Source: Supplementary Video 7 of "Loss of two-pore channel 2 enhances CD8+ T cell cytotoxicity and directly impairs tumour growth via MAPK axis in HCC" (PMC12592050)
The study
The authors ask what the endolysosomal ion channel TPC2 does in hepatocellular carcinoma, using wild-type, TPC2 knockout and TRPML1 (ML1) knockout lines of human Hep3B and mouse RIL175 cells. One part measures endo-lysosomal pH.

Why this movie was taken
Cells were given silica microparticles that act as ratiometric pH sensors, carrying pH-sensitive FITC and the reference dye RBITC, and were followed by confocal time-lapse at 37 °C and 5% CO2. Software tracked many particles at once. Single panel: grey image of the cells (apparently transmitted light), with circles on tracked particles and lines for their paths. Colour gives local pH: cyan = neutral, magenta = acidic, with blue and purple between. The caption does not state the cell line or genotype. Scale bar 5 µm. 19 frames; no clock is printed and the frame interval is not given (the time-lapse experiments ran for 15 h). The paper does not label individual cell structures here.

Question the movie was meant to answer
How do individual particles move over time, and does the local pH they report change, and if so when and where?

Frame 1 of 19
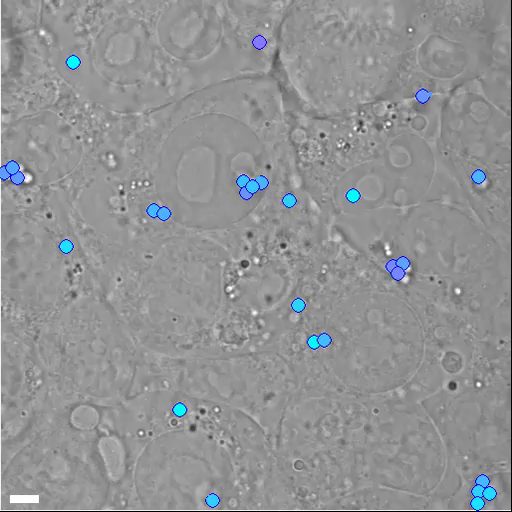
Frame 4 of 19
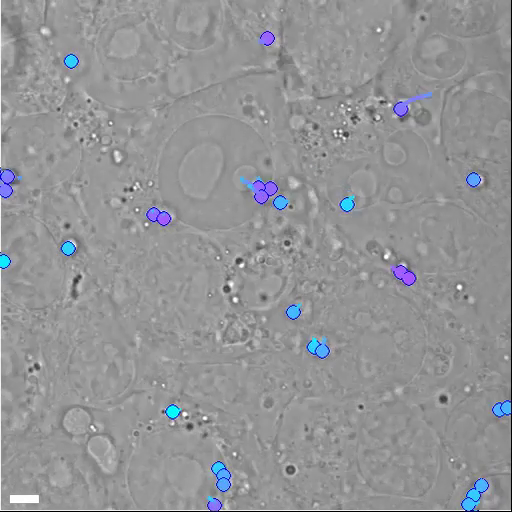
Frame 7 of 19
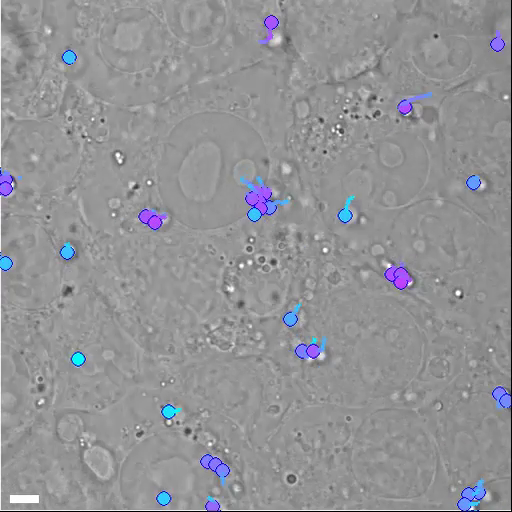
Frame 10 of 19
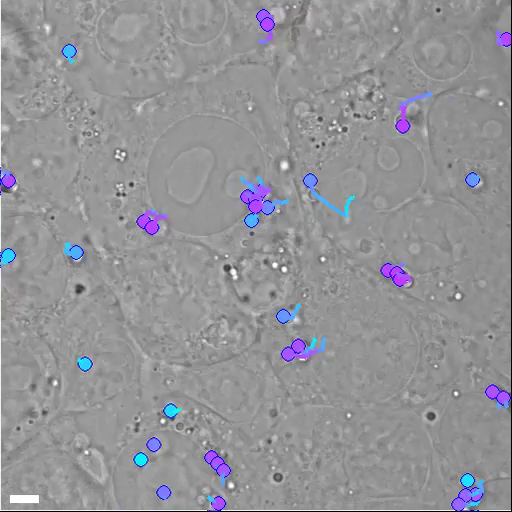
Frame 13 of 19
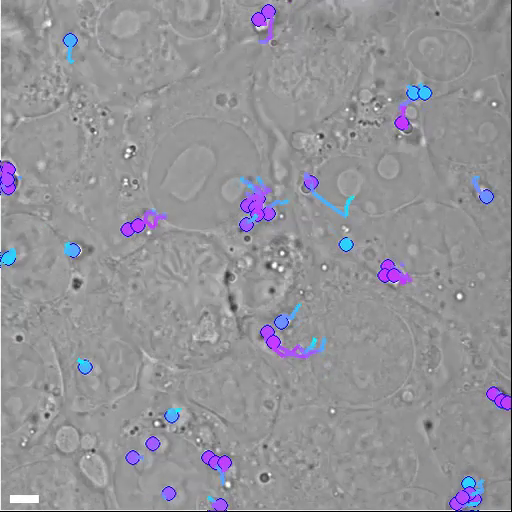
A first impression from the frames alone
Mitosis gives an internal clock: either frames are minutes apart or this division is very slow. The lower cell goes from chromosome condensation (about frame 7) through a rosette (12-13) and comb (16) to a furrow (17) and a new border (18). The comb-to-border step takes about two frames. From established knowledge, anaphase to furrow completion takes minutes to tens of minutes, and mitosis in cultured cells is usually around an hour. A normal division therefore implies minutes per frame, so the clip covers a few hours at most and the early clusters acidify within tens of minutes. If instead 19 frames span the full 15 h, prometaphase and metaphase would last hours, which would point to a mitotic delay. Either answer changes how the pH kinetics are read.

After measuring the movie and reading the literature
A dividing cell confirms minutes-per-frame timing
One cell divides in an ordinary way during this movie, and matching the clip to a longer one that the paper plots in minutes suggests about 3 minutes per frame, so the clip covers roughly an hour or less rather than 15 hours and shows no sign of slow division.

What could not be tested comes first. No original metadata were available, Video 5 and the Fig S1 images were not opened, and only one cell in this field can be staged through division. The paper's stated interval (2 min) also goes against the clock I prefer.

That one cell, of the two named, divides as the first reader described. Condensing content without a clear nuclear rim is seen at about frames 6-8, a chromosome rosette at 11-13, separated masses or a comb at 16, a deep furrow at 17 and a border at 18. The upper cell is cut by the image edge.

The either/or can be settled. Video 4, captioned RIL175 wild type, is the same recording: 18 of 18 Video 7 frames match the Video 4 frame one earlier (r=0.98, against mostly 0.4-0.5 for neighbours). The paper plots the Video 4 particle against minutes in Figure 1J. Marker colours decoded to pH follow most of that curve, and eight landmarks chosen by eye give 2.95 min per frame. Plotted time divided by frames gives 2.91-3.06 in 5 of 5 single-particle movies opened. On this clock the clip lasts about 53 min, comb to border about 6 min and rosette to furrow 12-15 min. Rim loss to rim return takes roughly 41 min, with an uncertain start; mitosis averages 45 min across seven human and mouse lines. One independent division, in Video 6, goes from round to two cells in about three frames. The 15-hour reading fails on either of the paper's clocks. This one cell shows no delay; whether the line ever does is untested.

Against about 3 min: the Supplementary Methods say 2 minutes; the shaded intervals in Figure 1 differ from the printed acidification times by roughly 5-15%, so the axes are not fully self-consistent; decoded colour at Video 4 frames 29 and 33-34 departs from the curve; and the printed times are not all multiples of 2 or 3 min. At 2 min per frame the clip would be 36 min and rim-to-rim about 28 min, which one cell cannot rule out. I put about 3 min at 70%. Why the numbers differ, perhaps stacks slower than the set interval, is a guess. If 2 min is right, plotted times are about 1.5-fold too long in the five lines examined.

Verdict: observation real, minutes-per-frame inference correct, division ordinary, and a minutes-scale interval already in the paper. What is left is the identity of the unlabelled movie (RIL175 wild type) and a 2-versus-3-minute reporting mismatch.

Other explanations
1. 19 frames span 15 h (about 50 min/frame) with mitotic delay. FOR: main text says time-lapses ran 15 h. AGAINST: both of the paper's own clocks (2 min stated, ~3 min plotted) exclude it; comb-to-border would take about 100 min. Under 1%.
2. True interval 2 min, Fig 1 time axes stretched about 1.5-fold. FOR: explicit methods sentence; Fig 1 shading/tA mismatch shows the axes are not above doubt. AGAINST: 5 of 5 panels share the scaling (though a shared scaling error would do that too); rim-to-rim would be ~28 min, short against 45, but n=1 with uncertain start cannot decide. About 25-30%.
3. Irregular or dropped frames. AGAINST: even correlations, 18 of 18 alignment, near-linear landmarks. About 2%. Regular subsampling of a faster recording is possible but leaves minutes per frame unchanged.
4. Lower cell not dividing (focus change, dying). AGAINST: rosette, comb, furrow, two daughters, re-formed rim in order. Under 1%.

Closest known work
Nearest: PMC12592050 (source; opened): gives both an interval and time axes; left over are the identity of Video 7 (RIL175 WT, same recording as Video 4) and the mismatch between stated and plotted interval.
PMC9052195 (opened): same sensor family and method, imaged every 30 s for 1-3 h, acidification 16-20 min in breast cancer lines; says division is not observed on its timescale. Differs: division occurs here.
PMC5077699 (opened): mitosis averages 45 min in seven human and mouse lines; makes this division ordinary.
PMC10620154 (abstract only): phototoxicity can prolong mitosis; no delay is needed here.

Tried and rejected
Mitotic delay: no sign in one staged cell at 2 or 3 min per frame; not a population test. Division used to choose between 2 and 3 min: cannot decide. Upper cell as second timing: cut by the edge. Gain 1.4 views saturated, replaced by a check montages. First colour decoder mixed trail and outline, replaced by disc-centre sampling, where frames 29 and 33-34 still depart from the plotted curve. Automatic scale-bar box was wrong (39 px); per-row count (30 px) used. Raw frame differences replaced by correlations. Could not be run: original metadata, Video 5 (opening limit reached; a directory listing showed a further folder of 71 frames, not analysed), Fig S1 images, more divisions in other lines.

